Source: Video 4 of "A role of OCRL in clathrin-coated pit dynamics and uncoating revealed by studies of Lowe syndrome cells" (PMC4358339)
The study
OCRL is an inositol 5-phosphatase that acts on the membrane lipid PI(4,5)P2 and binds clathrin. Mutations in its gene cause Lowe syndrome. The authors compare skin fibroblasts from a control subject and from a patient whose cells lack OCRL, to test what OCRL does in clathrin-mediated endocytosis.

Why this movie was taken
It is one of a set in which control or patient fibroblasts express fluorescent clathrin with either wild-type or catalytically inactive OCRL. Here a live patient fibroblast expresses RFP-tagged clathrin light chain (marks clathrin coats) and GFP-tagged wild-type OCRL. Spinning disk confocal. Left panel: clathrin, grey. Middle: OCRL, grey. Right: merge, clathrin red, OCRL green; the white circles in its first frame are not explained. Printed clock 00:00 to 03:56 (min:s), 60 frames, so about 4 s apart. The length of the scale bar is not stated. The labels would also fit the control-cell movie; the file number and caption point to the patient cell.

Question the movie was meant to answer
In a patient cell given wild-type OCRL, how do clathrin and OCRL spots behave over time, and how do the two signals relate at individual spots?

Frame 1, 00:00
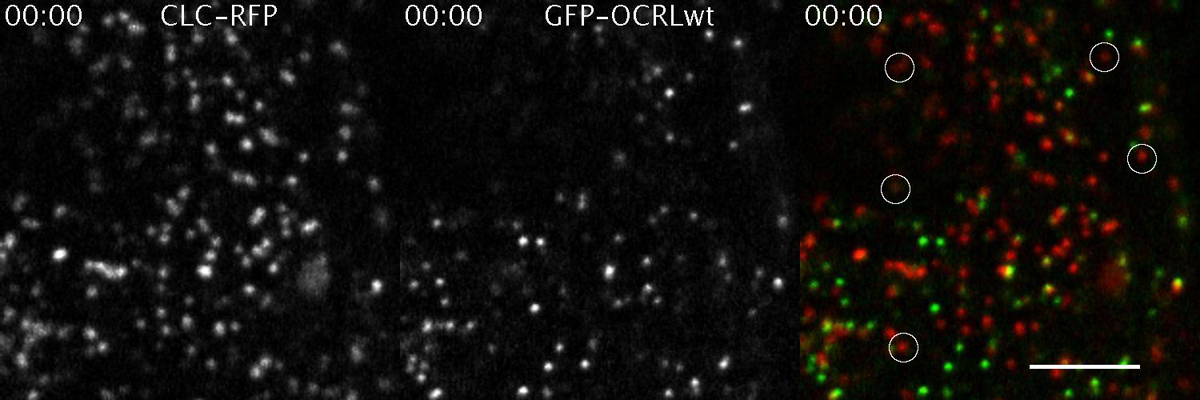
This patient fibroblast, which lacks its own OCRL, has been given GFP-tagged wild-type enzyme, and its clathrin is spread over many discrete, spot-like coats. In clathrin-mediated endocytosis, PI(4,5)P2 in the plasma membrane recruits adaptors, the adaptors recruit clathrin, and the coated patch curves into a pit that dynamin cuts free. The new vesicle must then lose its coat, and removing the 5-phosphate from PI(4,5)P2 loosens the adaptors' hold. Synaptojanin and OCRL can both do this. In mouse fibroblasts OCRL is recruited only after scission (PMC3062526), and in other cells it also sits on early endosomes bearing Rab5 and APPL1.

The movie asks whether the returned enzyme reaches coats, when it does so, and whether those coats then turn over. At this instant only about one in six clathrin spots carries detectable OCRL, as expected if it visits each coat only briefly. Many bright OCRL spots lack clathrin and are probably endosomes or freshly uncoated vesicles. Clathrin also forms a short chain, perhaps clustered pits, and one large hazy patch, possibly an internal compartment. Three of the five circled sites hold fainter-than-average clathrin, so they may be pits chosen for following. A single frame cannot separate growing, stalled and departing coats.

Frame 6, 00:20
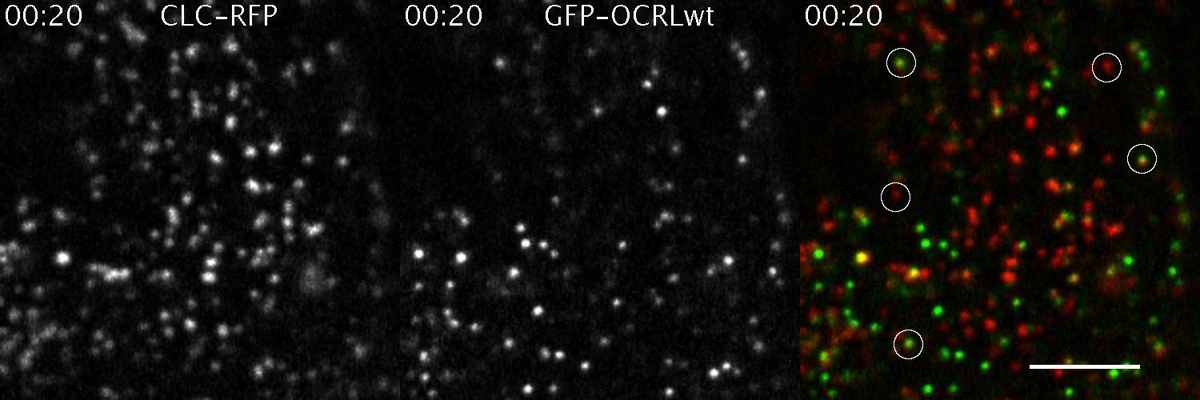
Returned OCRL is now joining coats that already existed, arriving late relative to clathrin. The circles move with individual coats, supporting the guess that these were chosen for following. Three of the five gain OCRL within roughly the last 8 s, after showing clathrin with little or no OCRL. At the one near the right margin, clathrin is still at its starting level as OCRL rises, so recruitment comes before any coat loss there. At the lower site clathrin has already fallen by about half, as if its coat is starting to come off or the vesicle is leaving the focal plane. The other two still have clathrin without clear OCRL, so they are probably at an earlier stage.

OCRL also accumulates on a bright coat at the left and on part of the clathrin chain, so large or clustered coats can recruit it too. Another coat, at the upper right, which carried both proteins at the start, has lost both, consistent with vesicle release and uncoating.

Late arrival fits recruitment at or just after scission, probably through OCRL's clathrin and adaptor contacts and Rab5. Neither scission nor PI(4,5)P2 is reported here, so that timing remains inferred.

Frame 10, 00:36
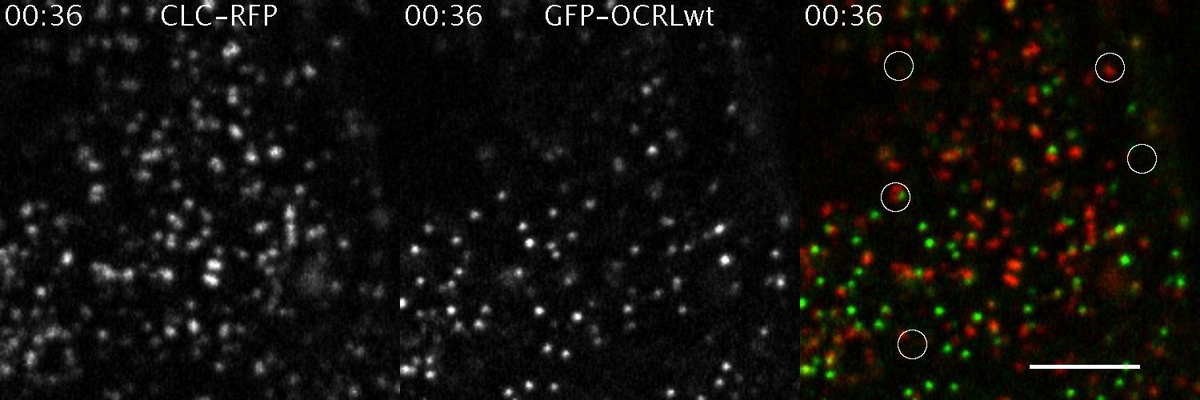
The coats that had recruited OCRL are completing their cycle: by now three of the five followed sites have lost both proteins. At the right-margin site, clathrin fades over about 8 s while OCRL stays bright, then OCRL disappears within the next 8 s. The lower site does much the same. This order supports uncoating, with OCRL briefly outlasting clathrin on the new vesicle, although neighbouring margin spots fade too, so movement out of focus may contribute. At the upper-left site the two proteins fade together, so a clear OCRL tail is not universal.

The left-middle site strengthens in clathrin and has an OCRL spot at its edge; the upper-right site remains clathrin only. Several unmarked coats in the central region also change from clathrin alone to both proteins, so the sequence is not confined to chosen sites.

The large left coat loses its OCRL and about 40% of its clathrin since 00:20, whereas the clathrin chain holds its clathrin as its OCRL wanes. Perhaps one pit left while neighbours in the cluster stayed.

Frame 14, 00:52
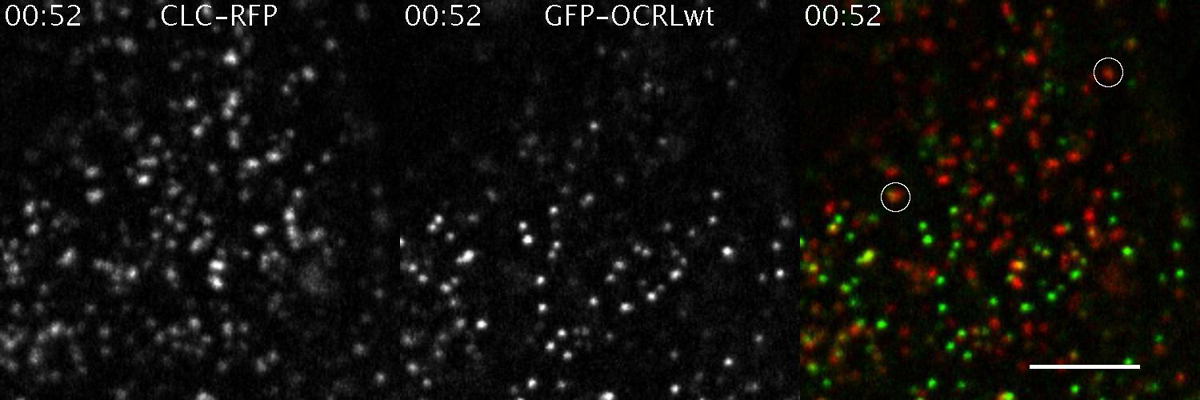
OCRL recruitment is now reaching the slower of the followed coats. The left-middle coat grew from barely detectable clathrin at the start to a bright coat, and OCRL is only now rising directly over it. The OCRL spot seen at its edge faded within about 8 s, so it was probably a neighbouring vesicle or a failed visit. The upper-right coat began with more clathrin yet remains without clear OCRL after 52 s, so the enzyme's arrival probably follows each pit's own maturation, not the time since clathrin assembled.

The large left coat, which had lost its first OCRL, now receives a second round on the clathrin it kept: OCRL builds over about 8 s, while an OCRL spot beside it closes in until the two touch. This repeat visit favours a hotspot that releases more than one vesicle, though a nearby endosome may contribute. The clathrin chain loses about half of its brightest signal after its OCRL has faded.

Elsewhere, a close pair of bright OCRL spots stays clathrin-free throughout these 16 s. OCRL left the finished coats within about 8 s of clathrin fading, so this pair is more likely endosomes than freshly uncoated vesicles.

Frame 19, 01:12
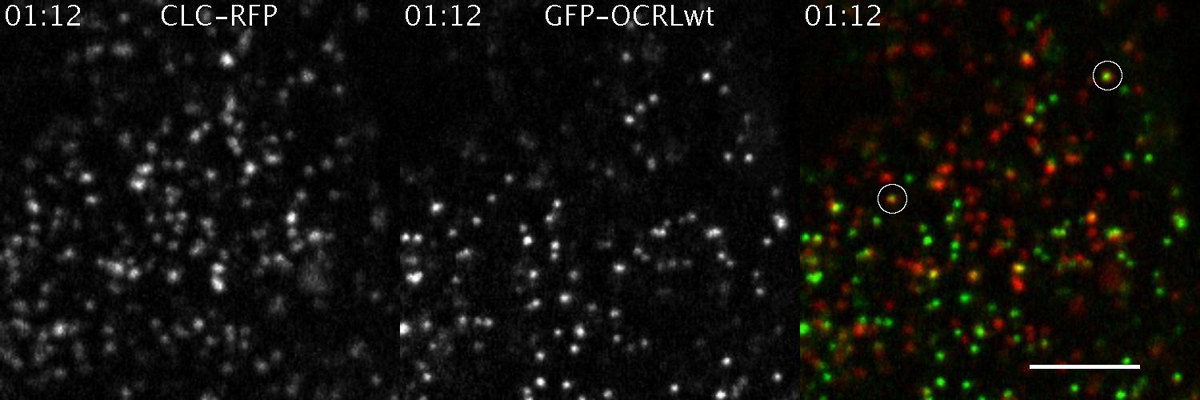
The slowest followed coat has now matured enough to recruit OCRL. The upper-right pit carried clathrin alone for about a minute, then gained faint OCRL at 01:00 to 01:04 that brightened through 01:12 while clathrin declined by about a quarter. It was therefore slow rather than stalled, which strengthens the idea that a change in the pit itself invites the enzyme. Scission is the likeliest candidate, since OCRL arrives only after it in mouse fibroblasts (PMC3062526), but nothing here reports it.

At the left-middle coat, OCRL rises to 01:00 to 01:04, dips at 01:08 and is recovering by 01:12, while clathrin stays nearly level. Uncoating has therefore not clearly begun there.

The large left coat goes further: its clathrin halves by 01:00 as its second round of OCRL peaks, then OCRL falls to under half by 01:12 and resolves into two spots. This coat thus clears clathrin before OCRL, consistent with uncoating.

The close pair of clathrin-free OCRL spots persists, although one dims, so a longer-lived endosomal pool still looks likely. More OCRL spots also appear in the upper region, some on coats, others without clear clathrin.

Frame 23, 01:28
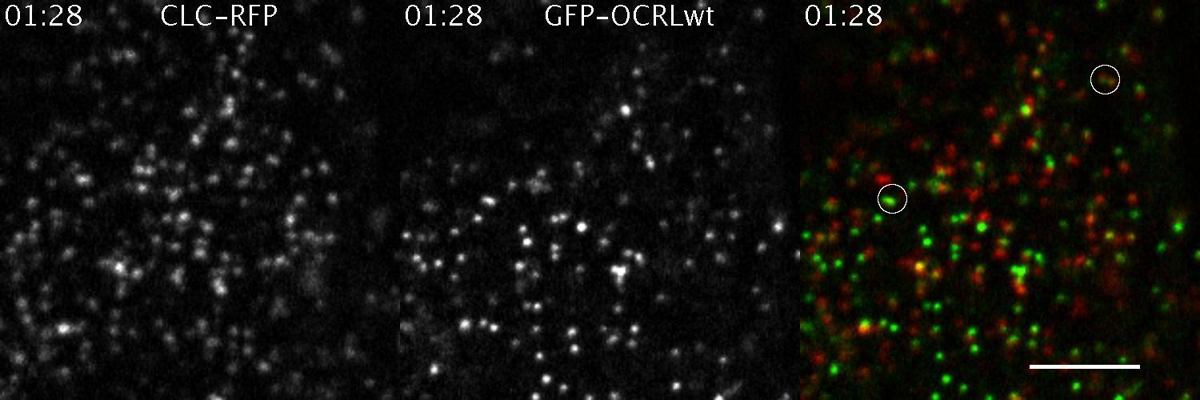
The two remaining followed coats are now passing through the uncoating step, with OCRL outlasting most of the clathrin at both. At the upper-right pit, OCRL peaks at 01:12 to 01:16 as clathrin continues to decline, leaving mainly OCRL at 01:20, and by 01:28 only faint traces of both remain. After about a minute with clathrin alone, this pit lost most of both proteins within roughly 24 s of OCRL's arrival, so maturation was slow but the final step was quick.

At the left-middle coat, OCRL roughly doubles from 01:12 to a peak at 01:20 and stays high at 01:28, while clathrin holds until 01:16 and then falls by more than half. The OCRL spot also stretches into a short double spot by 01:24 to 01:28, as if the vesicle is moving off or a second one lies beside it.

New recruitment continues beside and on unmarked coats. One central site goes from faint to strong OCRL between 01:20 and 01:24, even as clathrin there is still increasing, and OCRL builds over part of a clathrin cluster below it.

Two close OCRL pairs with little clathrin last all 16 s. Another pair converges, then separates again, probably mobile endosomes touching without fusing.

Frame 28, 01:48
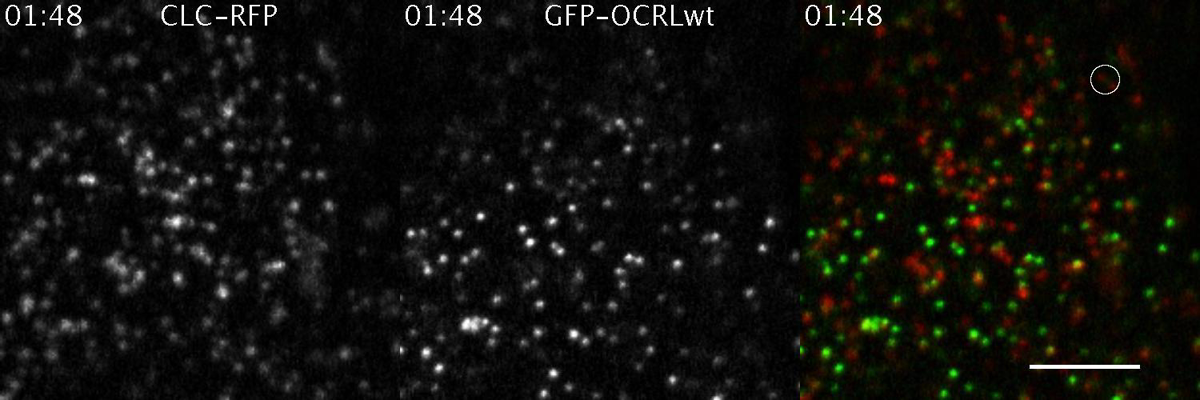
The left-middle coat has now finished, and its OCRL leaves abruptly. The enzyme is still bright at 01:28 but gone from the site by 01:32, with only weak clathrin left. Loss within one 4 s step suggests that the vesicle left or its OCRL detached quickly. The upper-right site instead keeps faint traces of both proteins to about 01:40 and then only weak clathrin to 01:48: residual coat, or perhaps a new pit starting there.

The large lower-left coat behaves differently: OCRL builds and spreads over roughly 16 s while clathrin holds, clathrin begins to dim only by 01:48, and the neighbouring OCRL spots close in. Several pits maturing out of step, or endosomes joining them, would explain this slower course.

At the central site where OCRL had risen by 01:24, it fades over about 12 s after 01:32 while clathrin remains prominent. One vesicle may have left a shared hotspot; coated structures can persist after scission in mouse fibroblasts (PMC3062526). OCRL loss alone clearly does not prove uncoating. Meanwhile, a nearby clathrin-poor OCRL pair lasts all 20 s, still favouring an endosomal pool.

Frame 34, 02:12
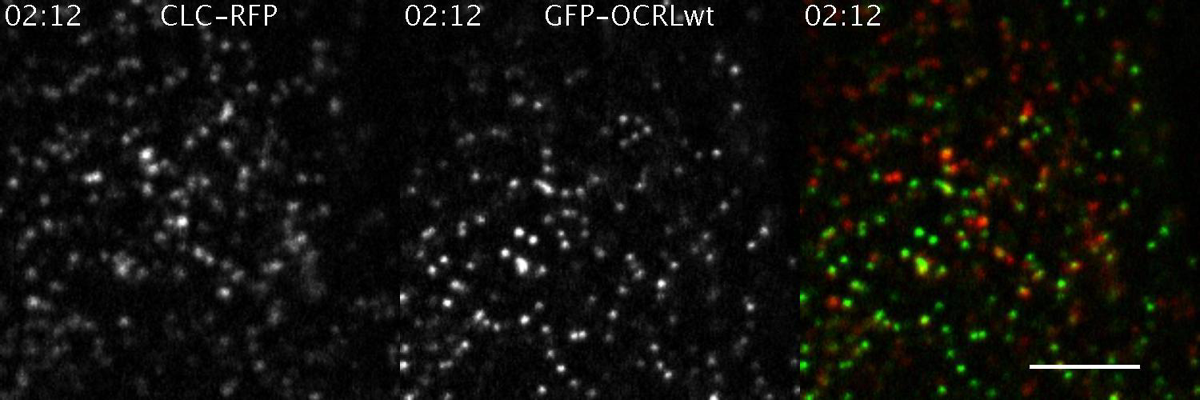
Clathrin clusters are recruiting and losing OCRL piece by piece, as expected if each holds several pits at different stages. At the large lower-left coat, the OCRL mass separates into small spots by 01:52 to 01:56, then fades to about a third by 02:04 to 02:12 as clathrin also falls. This favours several pits or vesicles over one large structure, although clustered endosomes remain possible.

The central clathrin cluster shows the earlier phase. Its clathrin brightens first, nearly doubling by 02:00, and diffuse OCRL then sharpens into two adjacent spots by 02:04; one is brightest through 02:08 and then weakens, while its neighbour becomes intense at 02:12. Clathrin is only slightly lower by then, so uncoating has barely begun.

Near the lower-right edge, a spot carrying both proteins appears within one 4 s step, so it more likely moved in or came into focus than assembled there. The last followed site fades without an obvious new pit, so its lingering clathrin was more likely residual. Just above the central cluster, the clathrin-poor OCRL pair lasts all 24 s, again suggesting endosomes.

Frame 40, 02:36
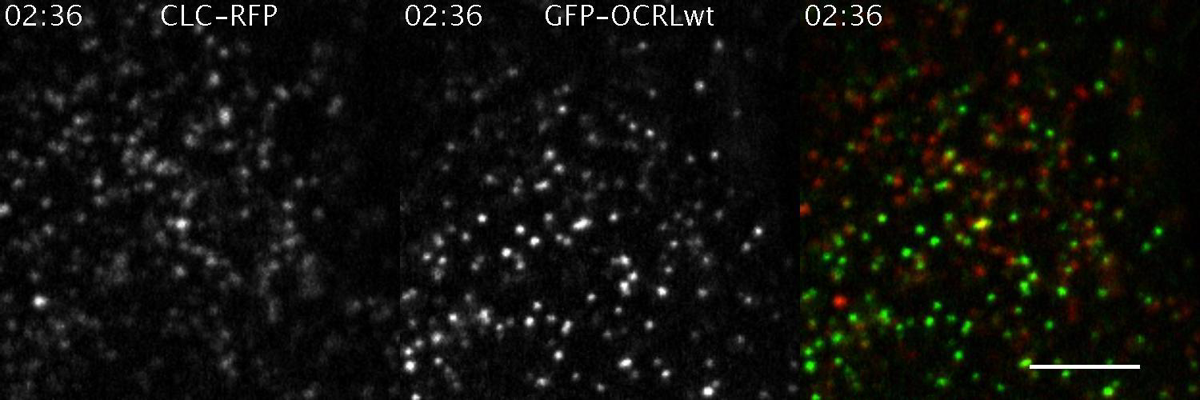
The central clathrin cluster has now followed its OCRL burst with coat loss. Clathrin already declines from 02:12 to 02:20 while OCRL is still intense and rising; both then drop sharply by 02:24, when OCRL breaks into small spots, leaving a faint remnant of OCRL and a dim clathrin haze by 02:36. That fits several pits uncoating close together, though vesicles leaving focus could contribute.

The cluster further above also loses its bright clathrin, becoming several weaker spots as paired OCRL spots sharpen over it around 02:28 to 02:32. A bright central coat keeps its clathrin throughout, with modest OCRL on and beside it from 02:20 until strong overlap appears at 02:36. This is the site that shed an earlier OCRL burst at 01:32 to 01:44 without losing its clathrin, so it is probably a hotspot entering a second round.

In contrast, a lower-left coat has roughly doubled its clathrin since about 02:00 and remains without clear OCRL on it, so abundant clathrin alone does not bring the enzyme. The clathrin-poor OCRL group near the central cluster persists all 24 s, consistent with endosomes.

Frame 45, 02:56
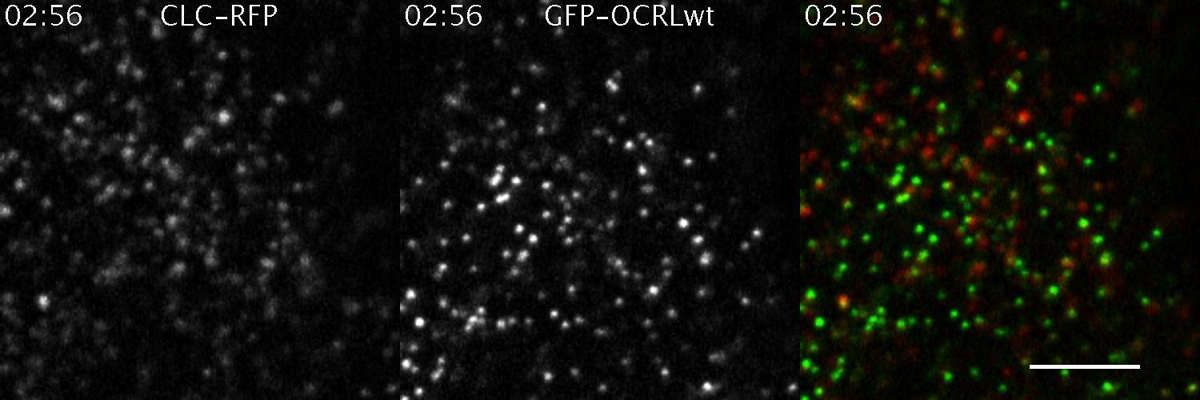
The bright central hotspot that had just recruited OCRL again now completes its cycle quickly. OCRL stays strong through 02:40 and 02:44, while clathrin drops by about half within one 4 s step between them; OCRL then persists in smaller spots and weakens through 02:52. OCRL again outlasts clathrin, as expected if the enzyme stays briefly on a vesicle whose coat is coming off, though departure from focus could contribute. The hotspot's earlier OCRL burst took no clathrin with it, so perhaps this vesicle carried off the last of the coat.

The clathrin-rich lower-left coat, without clear OCRL since about 02:20, shows its first overlap at 02:56. It was probably waiting to mature rather than unable to recruit the enzyme.

Elsewhere, a row of OCRL spots left of centre brightens stepwise from 02:40 and gathers into tight pairs by 02:52, with only weak clathrin. These could be endosomes gathering or several freshly uncoated vesicles. In the nearby clathrin-poor group, two spots last all 20 s while a third dims near 02:52, so this longer-lived pool, probably endosomal, also turns over.

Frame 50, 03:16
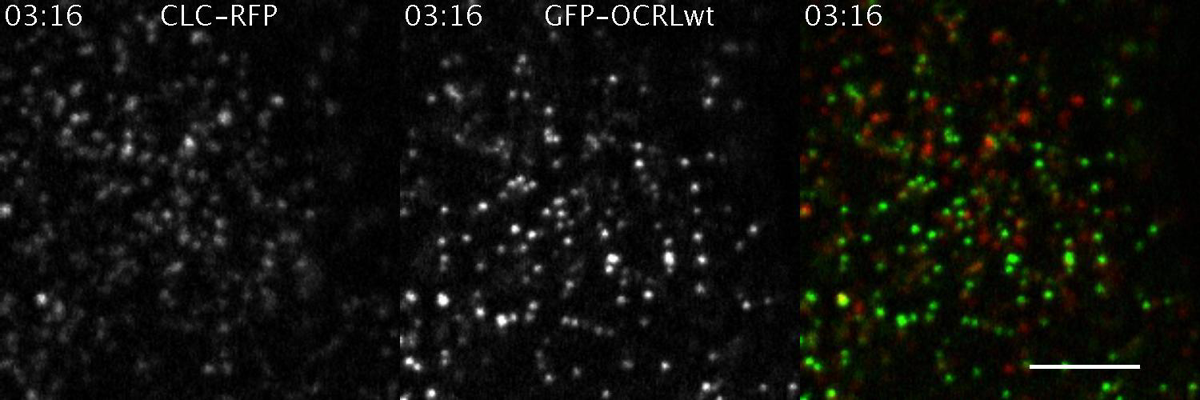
The lower-left coat that was slow to recruit OCRL is now strongly engaged with it. Its overlap, first seen at 02:56, strengthens by 03:04 to 03:08, and both proteins are still bright at 03:16. Recruitment was therefore real, but the coat has held for about 20 s, longer than at the last central coat. It may be a cluster of pits or a slowly finishing one; uncoating has not yet visibly followed.

Right of centre, two neighbouring sites go through the handover. At one, clathrin fades from 02:56 to nothing by 03:12 to 03:16 as OCRL gathers into a bright pair; at the other, OCRL rises over a coat that still holds some clathrin. Starting from coats makes late-stage vesicles likelier than gathering endosomes.

The OCRL row left of centre largely dims by 03:08, with small spots reappearing there by 03:16. That short life favours vesicles passing through over stable endosomes. The nearby clathrin-poor pair, by contrast, lasts all 20 s. One bright upper-central coat carries modest OCRL to 03:04, then loses it while keeping its clathrin, so an OCRL visit does not always end a coat.

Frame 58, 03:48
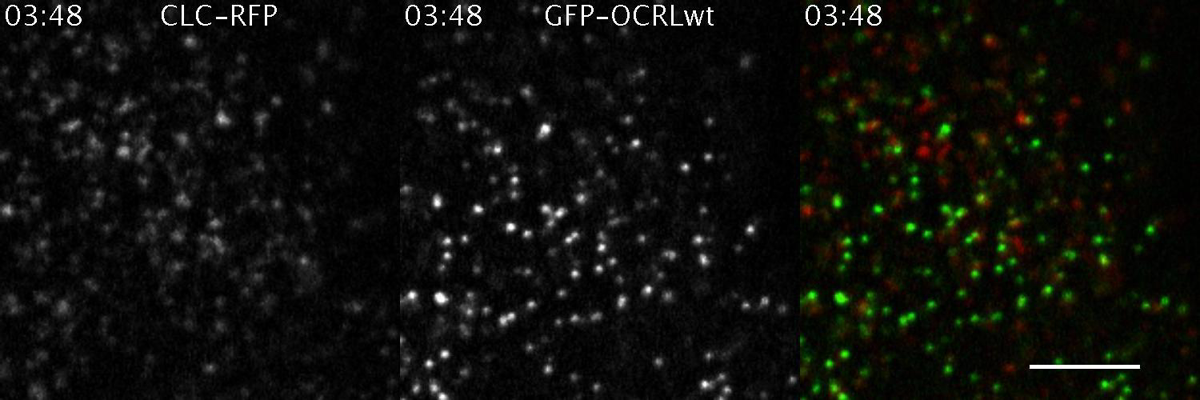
The stubborn lower-left coat is finally losing its clathrin, and again OCRL outlasts it. Both proteins overlap strongly through about 03:28, then clathrin fades to a faint haze by 03:44 to 03:48 while OCRL stays bright. That is nearly a minute since their first overlap, against roughly 24 s at the followed upper-right pit, so this is probably a cluster of pits finishing out of step. Bleaching of RFP is far too slow to explain the drop.

A bright upper-central coat shows the reverse order: it gains strong OCRL at 03:24 to 03:28, loses most of it by 03:32, and only then fades in clathrin, being nearly gone by 03:48. OCRL need not be the last to leave. Its neighbour keeps clathrin without clear OCRL until a weak spot appears at its edge at 03:48, so nearby coats still mature on separate schedules.

Of the two OCRL sites right of centre, one pair disperses within about 12 s, favouring late-stage vesicles. The other loses its clathrin by 03:24 but keeps OCRL bright to about 03:44, so OCRL can stay some 20 s after a coat has gone. New clathrin-poor OCRL spots brighten above and left of centre by 03:44 to 03:48, while the pair near the central cluster lasts all 32 s, still probably endosomal.

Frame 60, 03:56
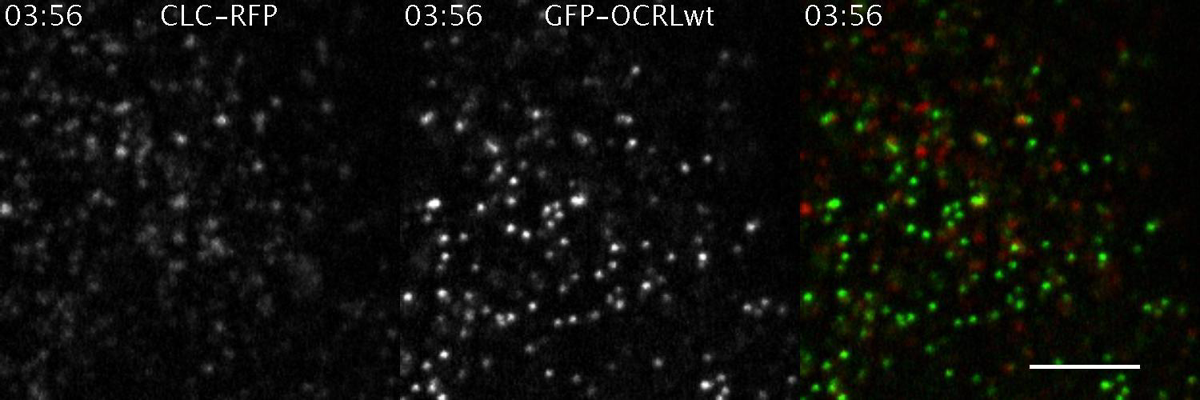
Clathrin coats are still recruiting OCRL as the movie ends. Near the centre, an established coat carries modest OCRL until 03:52, then shows an intense overlapping signal at 03:56. Two upper coats gain OCRL over these 8 s while still holding clathrin. On the brighter one, the weak spot that appeared at its edge at 03:48 strengthens at 03:52 but stays off-centre, so it may be one pit within a larger coat or a neighbouring vesicle. Another bright clathrin spot nearby still lacks OCRL, so coats mature independently.

A bright, clathrin-poor OCRL spot in the upper-central region loses more than half its signal within one 4 s step and is nearly gone by 03:56, more like a departing or uncoated vesicle than a stable endosome. The central clathrin-poor group resolves into four small spots while the pair below it stays put, consistent with a mobile endosomal pool.

Overall, returned wild-type OCRL usually reaches established coats late and often briefly outlasts clathrin. That fits a role around scission and uncoating, but showing that its phosphatase activity matters needs the inactive-enzyme comparison.

